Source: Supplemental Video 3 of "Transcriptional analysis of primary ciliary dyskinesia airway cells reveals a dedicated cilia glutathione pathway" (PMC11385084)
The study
The authors compare cultured airway epithelial cells from patients with primary ciliary dyskinesia (an inherited disease of motile cilia), their heterozygous mothers and healthy people, using single-cell RNA sequencing, proteomics and microscopy. Part of the work examines glutathione-S-transferases, including GSTA2, in multiciliated cells.

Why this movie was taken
It is a live-imaging test of tagged GSTA2. Normal human primary airway cells were transduced with a lentivirus expressing GFP-GSTA2 from a FOXJ1 promoter (FOXJ1 marks multiciliated cells in this paper), then differentiated at an air-liquid interface, which gives a mixed culture of ciliated and nonciliated cells. Green is GFP. Supplemental Video 2 is listed as the GFP-only counterpart. Single panel, one colour. The GFP position (N- or C-terminal) is not stated for this movie, though the name suggests N-terminal. Frame interval, duration and scale are not given; the file repeats many frames (about 461 distinct of 4601).

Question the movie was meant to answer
Where in living airway epithelial cells is GFP-tagged GSTA2 found?

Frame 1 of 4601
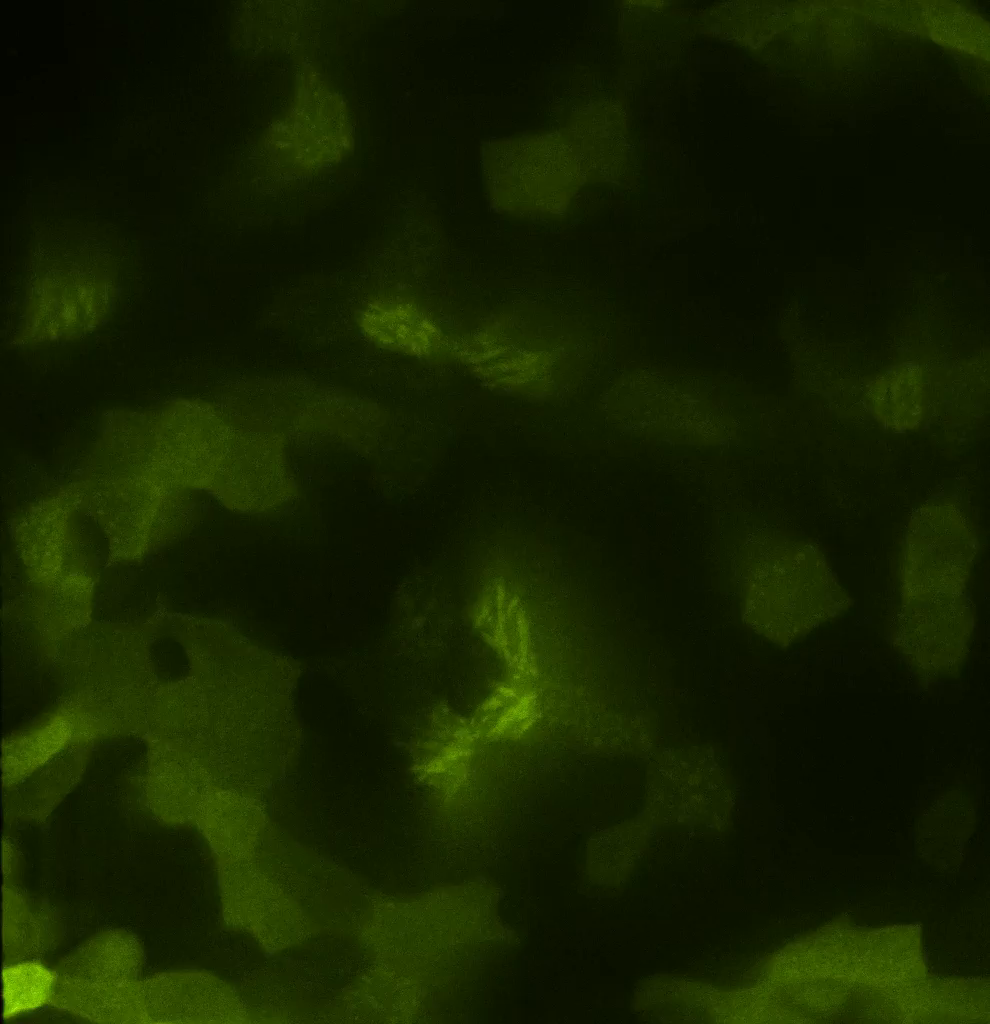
The airway epithelium here is a mixed sheet in which multiciliated cells, each normally bearing a couple of hundred motile cilia, work beside nonciliated cells; dynein motors bend the ciliary axonemes to sweep mucus along. GSTA2 is a small, soluble enzyme that joins glutathione to reactive, often lipid-derived compounds, and it is usually considered cytosolic. The FOXJ1 promoter should direct GFP-GSTA2 to multiciliated cells, so the test is whether the protein stays in the cell body or also reaches the cilia.

At this moment the fusion protein occupies both places. Several cells carry tufts of fine, parallel, GFP-positive strands, clearest in the curved group near the centre, and their shape and bundling identify them as cilia. Other cells are filled evenly to their polygonal borders, as expected of soluble cytoplasmic protein, while a few look speckled, perhaps because the focal plane grazes cilia end-on or the apical surface. Evenly filled cells may be ciliated cells cut below their cilia, or cells expressing the construct without cilia. Dark areas are probably untransduced or nonexpressing cells, or tissue outside the focal plane. Ciliary signal alone does not prove specific targeting, since free GFP can also diffuse into cilia; beating cannot be judged from one frame.

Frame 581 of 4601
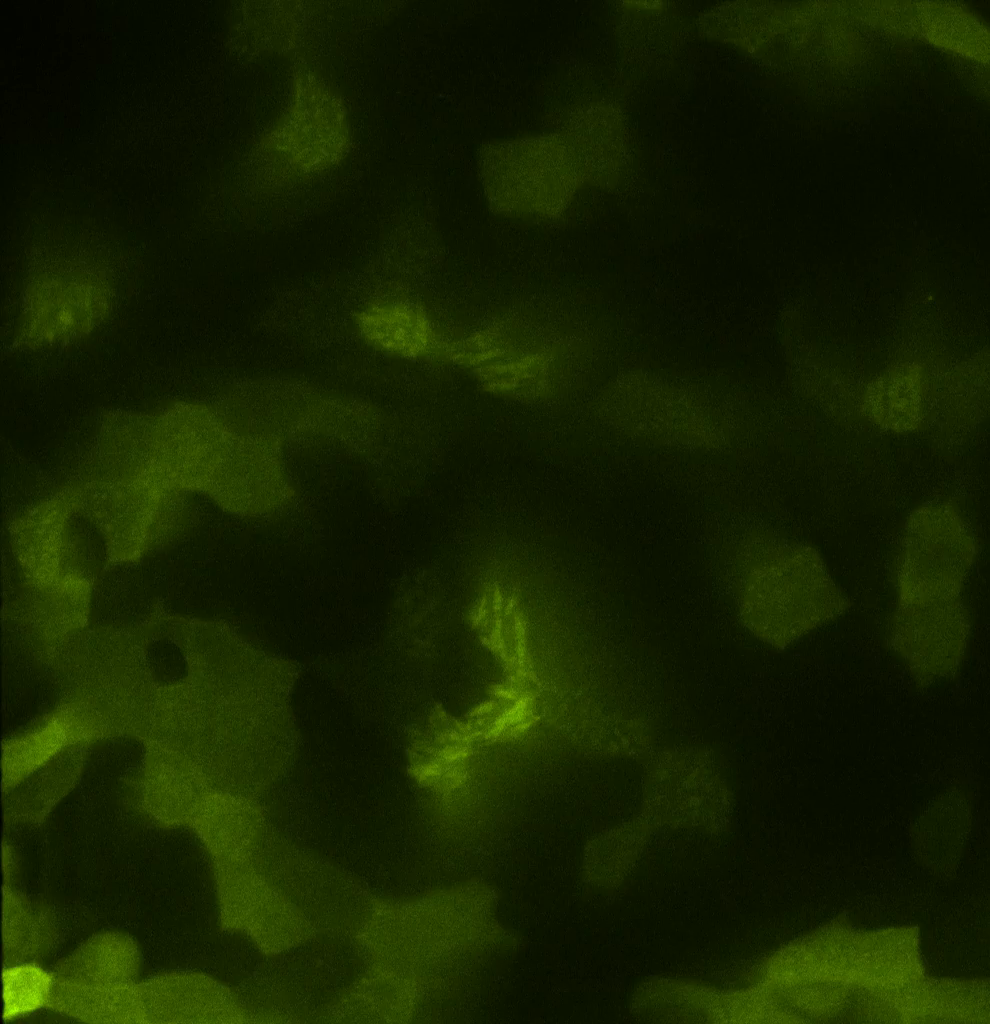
The multiciliated cells move their cilia rhythmically while the sheet beneath them stays in place. In the right-hand tuft of the upper-middle pair, the GFP-GSTA2-positive strands swing back and forth about 13 times, roughly once every four to five distinct images. Strands elsewhere also shift and regroup, most strongly at the bend of the curved central group. Evenly filled cells show no such rhythm and share only a slight drift, so tissue movement cannot explain it. Dynein-driven bending is the likely cause, although a sparsely sampled beat can look slower than it is and the frame interval is unknown.

Some speckled cells, such as the one just beyond the arm to the right of the central group, also flicker fast, so their speckles are probably moving cilia cut crosswise. Because the signal moves with the strands, the fusion protein is in or on cilia rather than in folds of apical cytoplasm. Tufts and evenly filled cells both keep their signal, so there is no sign of net redistribution. A steady pattern could still hide rapid exchange of a soluble protein, and it does not separate GSTA2 targeting from simple diffusion.

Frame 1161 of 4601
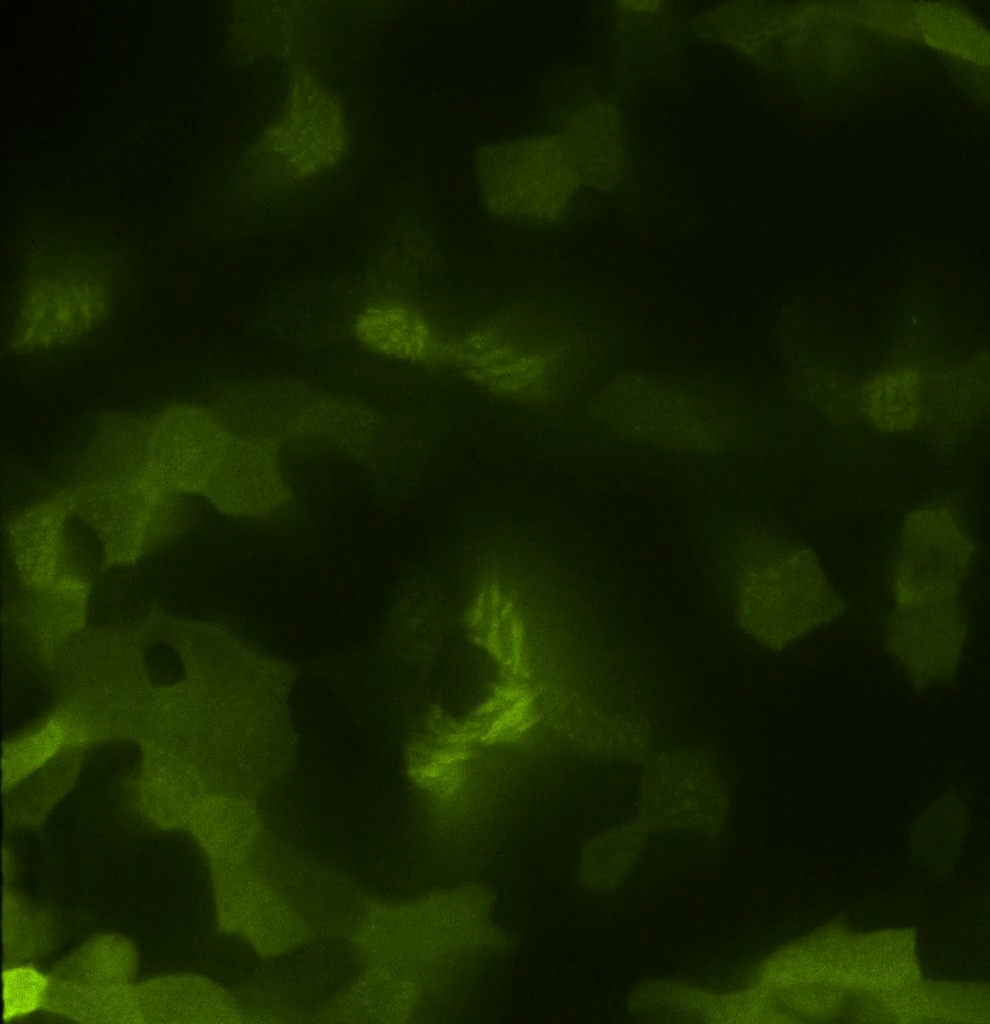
The cilia keep moving while their tufts stay put, as expected of axonemes anchored by basal bodies at the apical surface. The left tuft now has a slow apparent rhythm: its brightest GFP-GSTA2-positive patch shifts along the strands and back about five times in this interval. In the right-hand tuft of the upper-middle pair the swing also looks slower than before. Between these excursions the strands return to nearly the same places, so each posture is a passing phase. The parallel strands suggest that neighbouring cilia bend together, but a travelling wave cannot be established here.

The evenly filled cells keep their borders and roughly the same signal, with no sign that protein is moving from cell body to cilia. That fits a distribution already near steady state. GSTA2 normally forms dimers, so a tagged dimer would be about 100 kDa. Free GFP diffuses passively inside primary cilia (PMC5693955), and a larger dimer would probably enter more slowly. Diffusion therefore remains possible alongside binding or active transport.

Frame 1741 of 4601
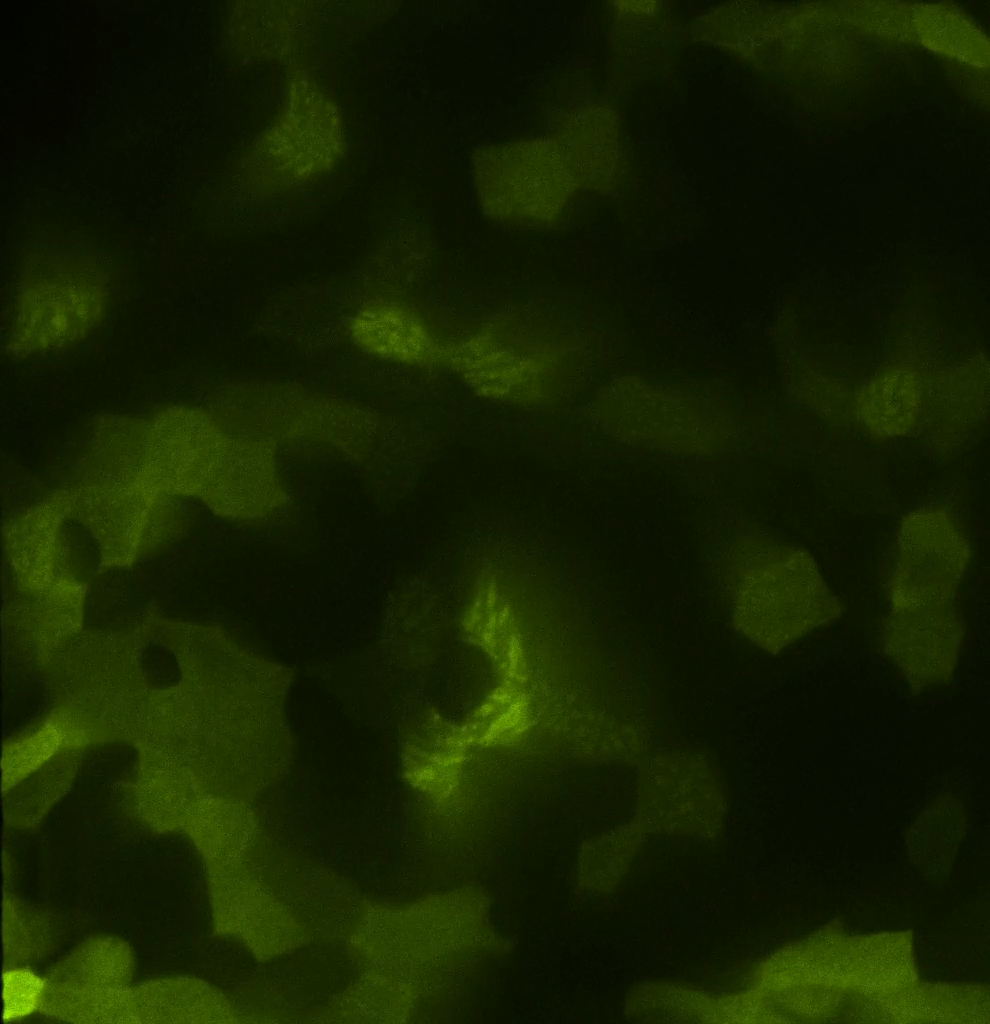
The cilia are still moving, but the apparent rhythm of many tufts slows together. Strands in the right-hand tuft of the upper-middle pair make only two or three slow swings here, and its left neighbour and the faint tuft beside the central group slow too. The left tuft does the opposite and cycles faster, about 13 times. Opposite changes at the same moment are what sparse sampling of a fast beat would produce, so this is probably a small shared change in beat frequency or image timing, not cilia stalling. A shared change in beating could come from temperature, which is not reported.

The left tuft alternates between clearer and more mottled strands without losing GFP-GSTA2. Where strands can be followed, the fusion protein extends along their visible length instead of sitting only at one end, which argues against confinement to the ciliary base or tip, though motion may smooth finer structure.

The broad, evenly filled cell beside the central group keeps its small GFP-free gap. That gap may be the narrow apex of a nonexpressing neighbour, or a vacuole or other compartment that excludes the protein; this single plane cannot decide.

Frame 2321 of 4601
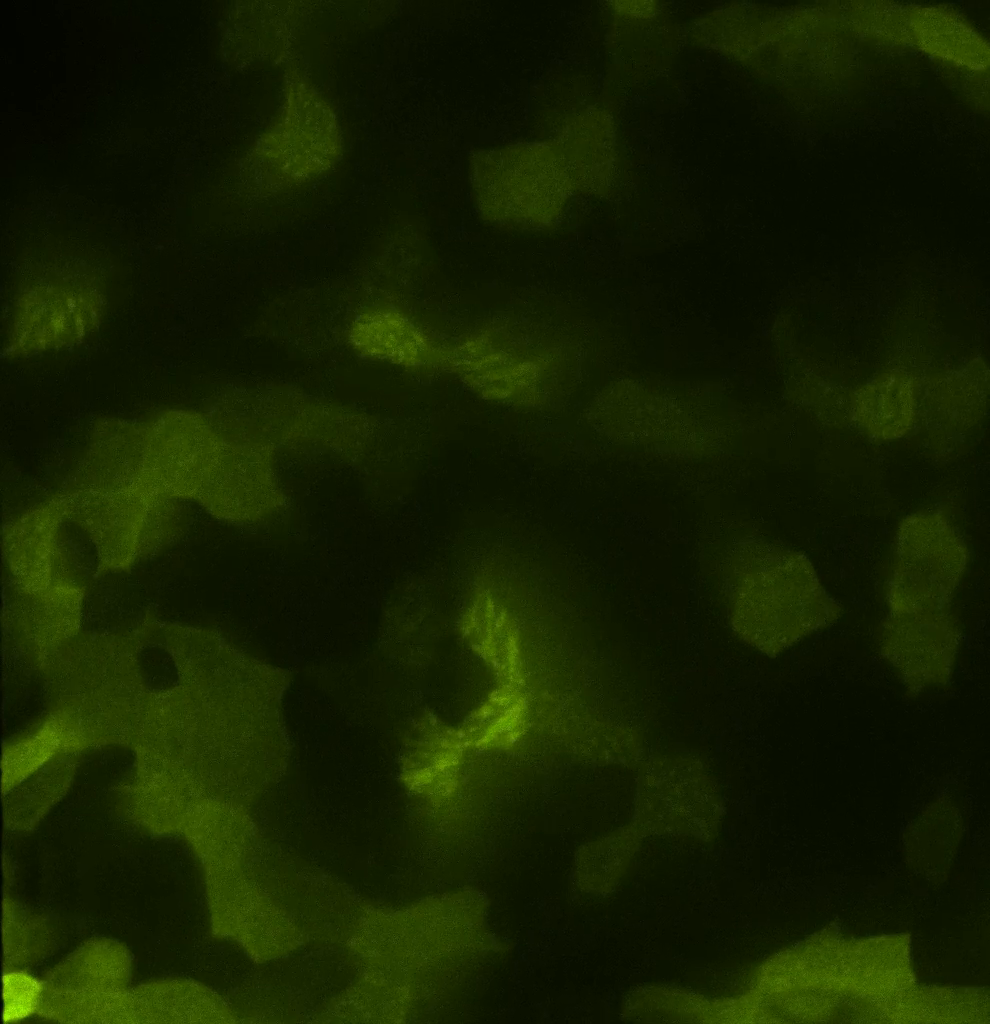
The cilia keep beating, and around frame 1800 the apparent rhythm of nearly every tuft changes at once. Strands in the right-hand tuft of the upper-middle pair go from slow swings to one about every four distinct images, while the left tuft becomes slower. Cells far apart in the sheet, with independent cilia, would hardly switch together by themselves, so a change in image timing or a shared change in conditions is more likely than a decision by each cell. Afterwards the tufts still differ in rhythm, so each cell probably keeps its own beat. GFP-GSTA2 stays in the cilia throughout, and evenly filled cells hold their signal.

The tufts do not share one orientation: strands run steeply in the small right-hand tuft but obliquely in the right member of the upper-middle pair. Human bronchial cultures can align beat directions under mucus flow and lose that order when mucus is washed off (PMC7242329), so poor long-range alignment could explain this, although beat phase and tilt also alter the projected angle. A faint tuft beside the central group beats too but is much dimmer than its neighbours, probably from lower transgene expression or a different focal depth, so brightness cannot rank ciliary enrichment between cells.

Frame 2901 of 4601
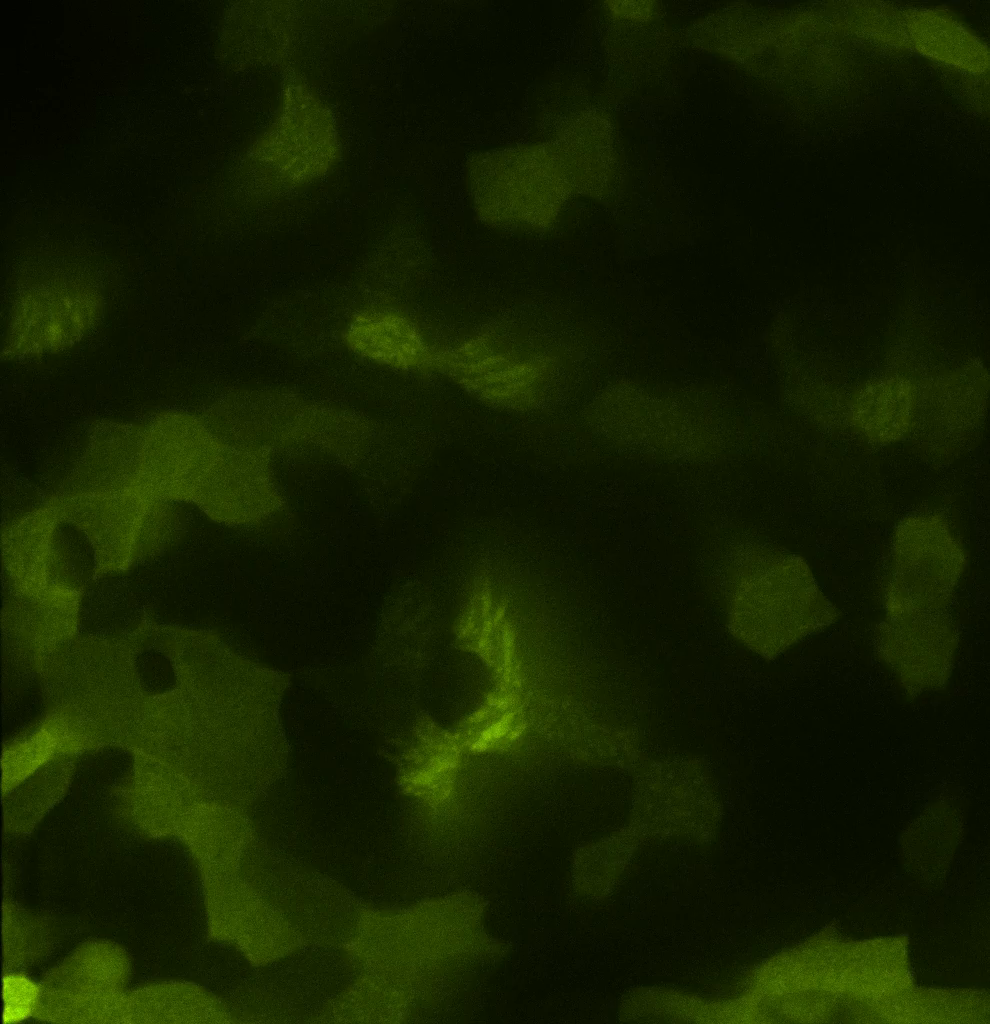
The multiciliated cells continue beating, and GFP-GSTA2 stays distributed between cilia and cell bodies. At the lower end of the central group, a bright bundle shifts back and forth about 15 times, roughly once every four distinct images. Beside it, finer GFP-positive strands spread over the dark neighbouring area the whole time, so the splay is a standing arrangement of anchored cilia and not an opening movement. Those projecting strands are probably the more distal parts of the shafts, supporting the view that the fusion protein extends well beyond the ciliary base.

Speckles have two behaviours. In the dim cell just beyond the arm to the right of the central group they flicker quickly, as moving cilia cut crosswise would. In the separate pentagonal cell farther right, fixed grains drift with the cell and show no rhythm, so they are more likely structures in or under its apical surface. Evenly filled cells and the GFP-free gap are unchanged apart from a slight common drift, so there is still no sign of protein moving between compartments.

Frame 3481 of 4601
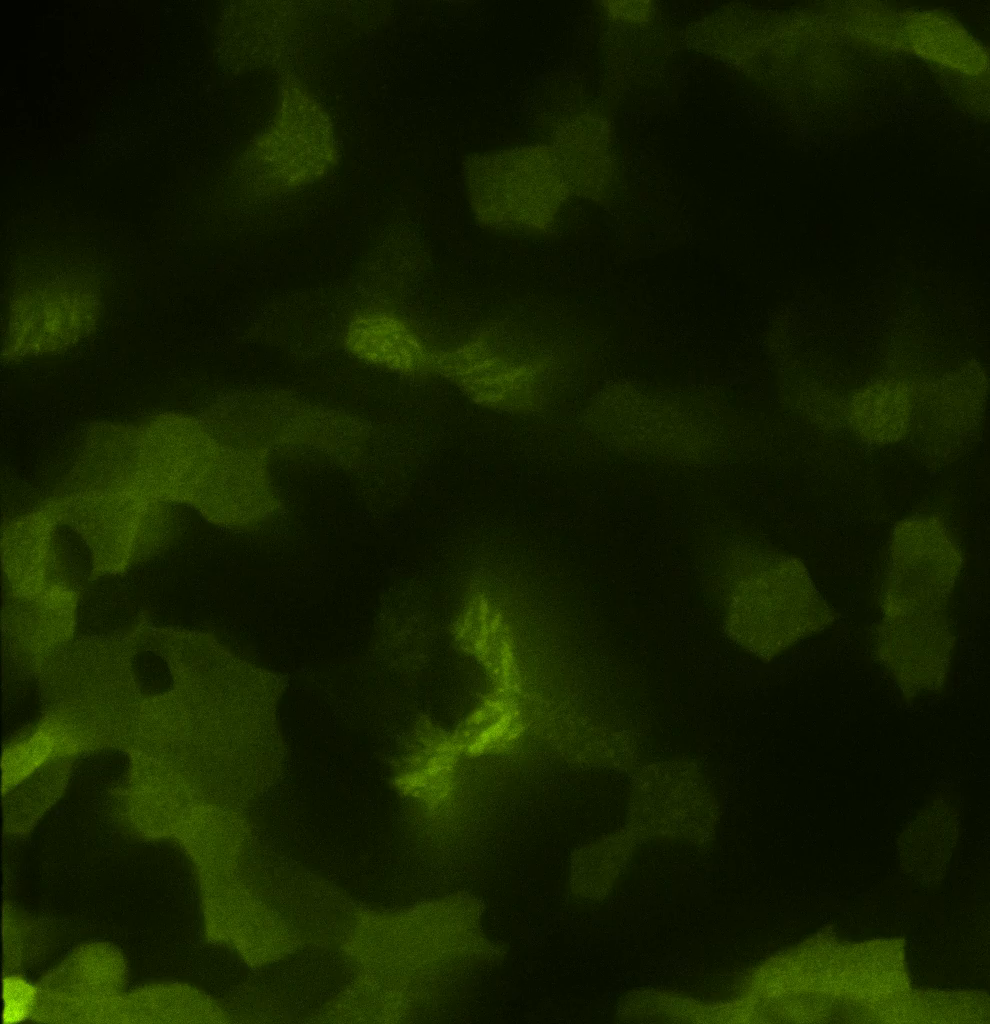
The multiciliated cells keep beating with GFP-GSTA2 in their cilia, so the fusion protein does not abolish motility, although subtler effects on beat frequency or waveform can't be judged. In the central group, the bright lower bundle shifts and returns about 12 times and the upper arm about 9 times in this interval. The finer strands beside the lower bundle stay splayed. Both arms therefore repeat small excursions around a fixed arrangement, as expected of anchored cilia sampled at different beat phases. Their different counts suggest that the group contains cilia of more than one cell or beat phase.

The cell bodies remain steady: adjoining cells keep different GFP-GSTA2 levels across sharp borders, most clearly between the broad cell with the gap and its brighter neighbour below. That fits a protein retained within each cell, since gap junctions generally pass only molecules of about 1 kDa or less. The differences probably reflect transgene dose, promoter activity or focal depth. With no net shift between cell body and cilia, the steady-state reading stands, but targeting and diffusion remain unresolved.

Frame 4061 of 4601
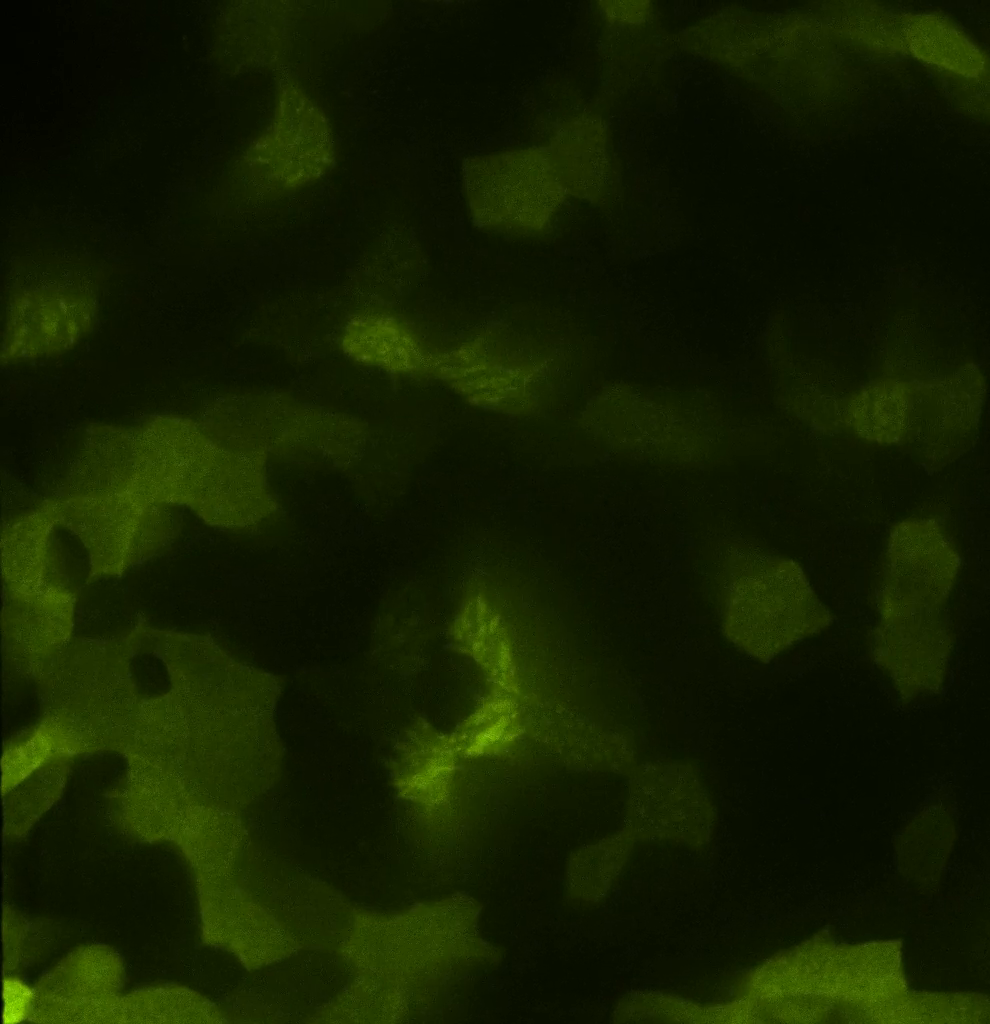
The multiciliated cells are still beating, with no lasting change in where GFP-GSTA2 sits. In the central group, the lower bundle completes about eight more back-and-forth shifts beside strands that remain splayed. The left tuft cycles more slowly, about three times, and its strands stay at least as distinct as before. The right-hand tuft of the upper-middle pair swings about once every four distinct images. Neighbouring cells thus still follow different apparent rhythms, as expected if each sets its own dynein-driven beat. Continued movement also implies that these cells still supply their axonemes with ATP.

The evenly filled cells and the GFP-free gap show only a slight common drift. This plane rarely shows cilia and the cytoplasm of the same cell sharply together, and the haze around the central group is probably out-of-focus cilia or cell body. Steady signals in separate cells therefore argue against a large redistribution, but cannot establish the cilia-to-cytoplasm balance within one cell.

